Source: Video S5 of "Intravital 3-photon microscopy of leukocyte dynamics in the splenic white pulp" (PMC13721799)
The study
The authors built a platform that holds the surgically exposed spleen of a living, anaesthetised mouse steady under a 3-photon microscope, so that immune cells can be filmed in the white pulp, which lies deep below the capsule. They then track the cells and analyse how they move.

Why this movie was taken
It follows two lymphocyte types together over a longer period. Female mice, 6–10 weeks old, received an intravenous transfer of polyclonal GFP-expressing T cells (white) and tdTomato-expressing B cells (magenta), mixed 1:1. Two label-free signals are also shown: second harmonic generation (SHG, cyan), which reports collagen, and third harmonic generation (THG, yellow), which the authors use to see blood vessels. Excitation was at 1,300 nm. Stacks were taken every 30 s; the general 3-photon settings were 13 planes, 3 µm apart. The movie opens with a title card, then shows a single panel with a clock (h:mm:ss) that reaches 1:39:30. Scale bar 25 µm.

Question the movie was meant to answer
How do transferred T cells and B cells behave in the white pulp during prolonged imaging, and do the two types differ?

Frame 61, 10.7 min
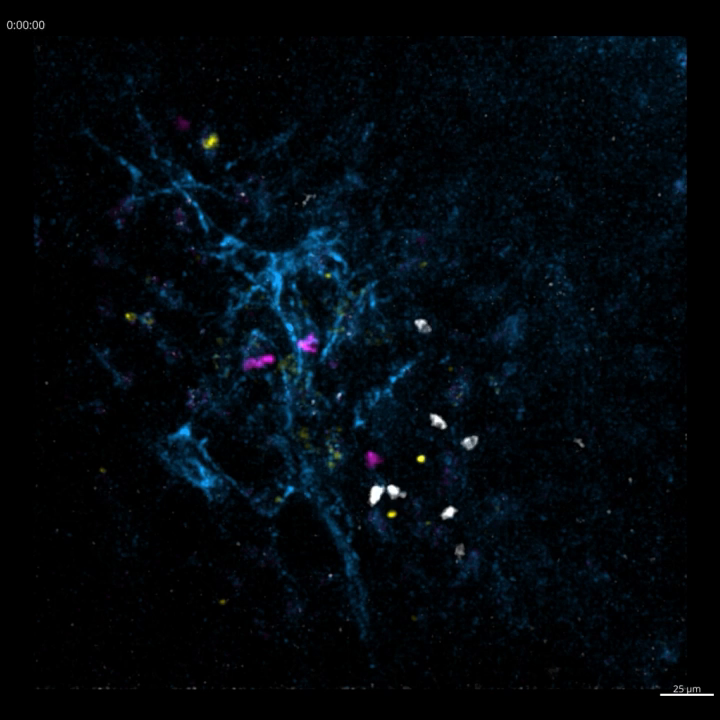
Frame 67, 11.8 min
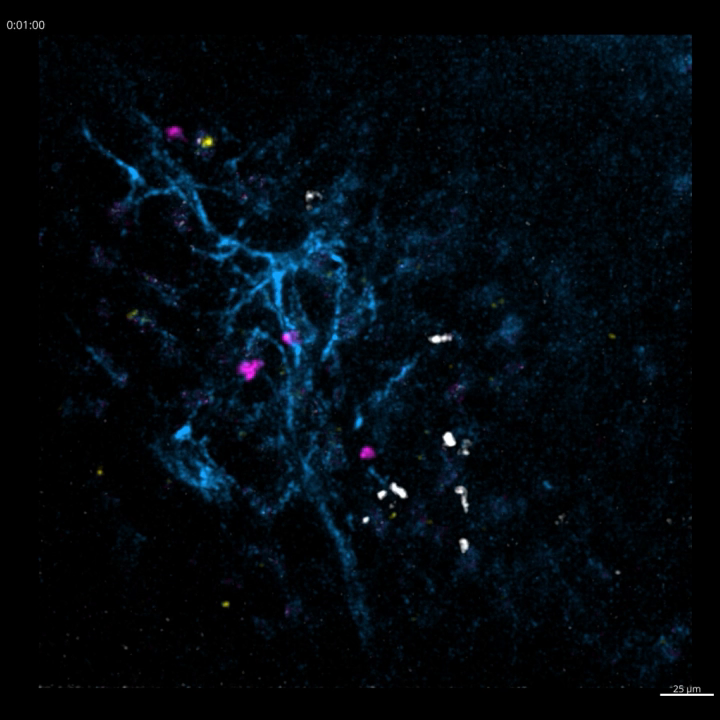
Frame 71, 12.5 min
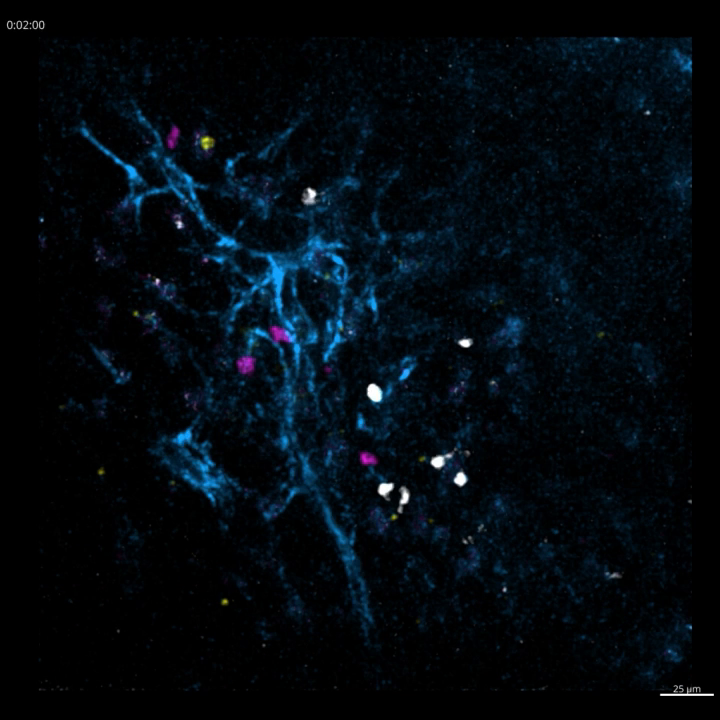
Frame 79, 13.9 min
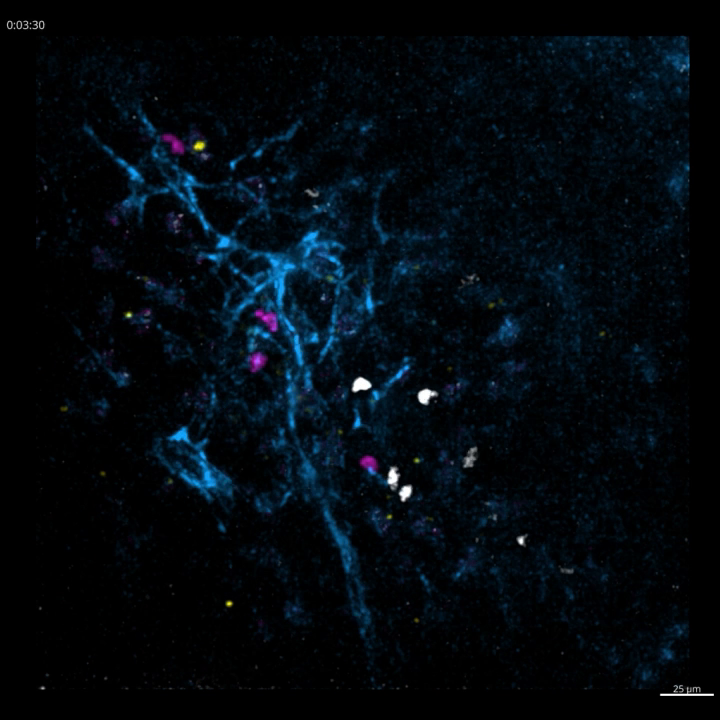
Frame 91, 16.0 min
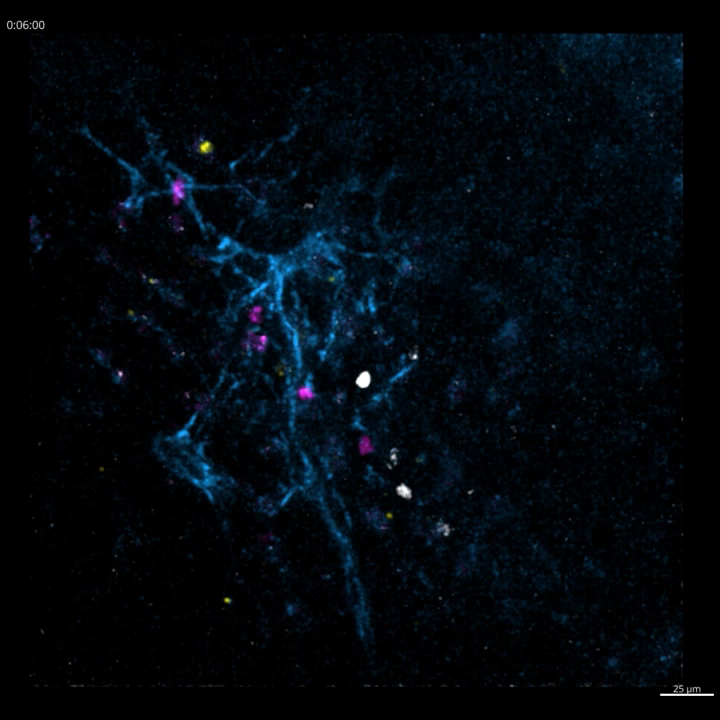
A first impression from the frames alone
The granular GFP-positive hub body may be present from the start and creep onto the hub. The notes date this body from about 0:22. A faint, granular GFP-channel body is already visible just above the hub at 0:00:30, 0:02:00, 0:07:00 and 0:18:00, roughly 10–15 µm from its later position. From about 0:23 a similar body lies on the hub and persists to 1:39:30 as flickering, sometimes ring-like granules. A single slow granular body would fit a phagocyte carrying GFP debris, or a dying T cell, better than a series of crawling T cells. Transient compact bright cells at the same place, as at 0:32:30, may be separate T cells visiting it.

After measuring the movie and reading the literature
Lingering grainy spot arrives late, not from start
In one mouse-spleen movie a grainy spot in the T-cell colour stays beside a collagen knot for over an hour, but the spots seen nearby in the first minutes look and move more like ordinary passing T cells, so one slow scavenger cell present from the start is unlikely though not ruled out.

The first reader proposed that a grainy body in the T-cell colour, seen on a collagen hub for most of this movie, is already present above the hub at the start and creeps onto it, which would suit a scavenging cell better than a run of T cells. What the body is cannot be tested: there are no separate depths, raw channels, or markers of death or phagocytes, and there is one body in one movie.

The parts are there. After reducing the file to 200 true stacks aligned on collagen, white objects appear above the hub in the first minutes and a body stays at the hub edge later. Joining them is the problem. The early object is bright and compact. The signal shifts about 13 µm between 8 and 9 minutes; later the area is blank for 4-5 stacks while other T cells and collagen are normal. A compact object appears at 17 minutes and leads, through a weak stretch, to a larger body on the hub. Against a firm split, the late body also blanks for up to 3 stacks, and the one early track long enough to score is somewhat large for a T cell.

Graininess proves little, because dim T cells are grainy too and stacks were denoised and divided between channels. I compared objects at equal total brightness. None of 51 other T-cell tracks is both as large and as dim at its peak as the limits met by 4 of 6 segments of the hub body; 22 early detections match T cells. The early objects are best read as passing T cells, at about 70%.

The late body is a genuine resident: its window is occupied in 121 of 128 stacks after 36 minutes (112 at the strictest threshold), with about 6 µm net movement. Its flicker partly follows hub collagen brightness (rho 0.48), and it brightens again late, which fits changing depth or light delivery and not steady bleaching. At 30-35 minutes another bright object and a B cell are there.

A sluggish T cell near the stack edge, a stalled or dying T cell, and a phagocyte holding GFP fit about equally. The other movies opened lack GFP T cells. The paper shows dots there in Figure 3I without comment. Confined macrophages filled with lymphocyte fragments are known from lymph-node follicles; what is left is a single unidentified example in splenic white pulp.

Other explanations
1. ONE granular body from time 0 (about 15%). For: all positions within 10-18 µm; an object does approach at 17-21.5 min; flicker can blank the late body too. Against: longer gap, 13 µm/min shift, compact early form.
2. Granularity is imaging only. For: dim T cells and early objects also look granular; hub brightness co-varies with hub SHG (detrended rho 0.48) and other white signal (0.36); denoising and channel division were applied; the excess is weakest at 50-65 min (+33 px). Against: 0 of 51 T-cell tracks are both as large and as dim. A local optical effect of the hub is not excluded.
3. Autofluorescent resident cell (about 10%, within the phagocyte share). Against: magenta/white 0.036 in the hub body, 0.016 in T cells, 0.315 in mottled left bodies. For: hub value is about twice the T cells', and correction may have removed shared signal.
4. Successive T cells pausing at one spot. Fits 21-36 min, when brightness is several times its later level and two objects appear; less easily 121 of 128 later stacks.
5. Bleaching or steady loss. Against: median brightness 705 at 36-60 min, 1,192 at 60-80, 3,495 at 80-100. This recovery also speaks against simple progressive death.

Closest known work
Nearest: PMC7614509 (passages opened). Non-migratory, confined tingible body macrophages in lymph-node follicles hold several fluorescent lymphocyte fragments in vacuoles; the paper also states that T cell zone macrophages clear dead cells in T zones. Same: a confined, multi-granular, lymphocyte-coloured body. Differs: lymph node B-cell zone, with macrophage reporters and death markers that are missing here. 
PMC7237890 (passages opened): intravital spleen imaging of transferred GFP T cells along perivascular stroma, almost stationary in red pulp. Same organ and label; no persistent granular body in the passages read.
PMC10947543 (abstract only): reticular stromal cells support lymph-node macrophages.
Left as new: only that one such body can be followed for over an hour at a collagen hub in splenic white pulp, identity unknown.

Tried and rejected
Noise: rejected, 121 of 128 late stacks exceed the 95% level of empty windows. Drift: small, and the body is fixed relative to SHG. Repeated frames: held 2-3 times; only 200 distinct stacks used. Global defocus for the 15-16.5 min gap: rejected. Magenta or THG bleed: not seen in displayed colours. Graininess alone as proof of a phagocyte: rejected, since dim T cells are grainy too. The gap alone as proof of two bodies: rejected after finding blanks of up to 3 stacks in the late body. Other movies as replicates: no GFP T cells. Depth, death and raw channels: cannot be tested.

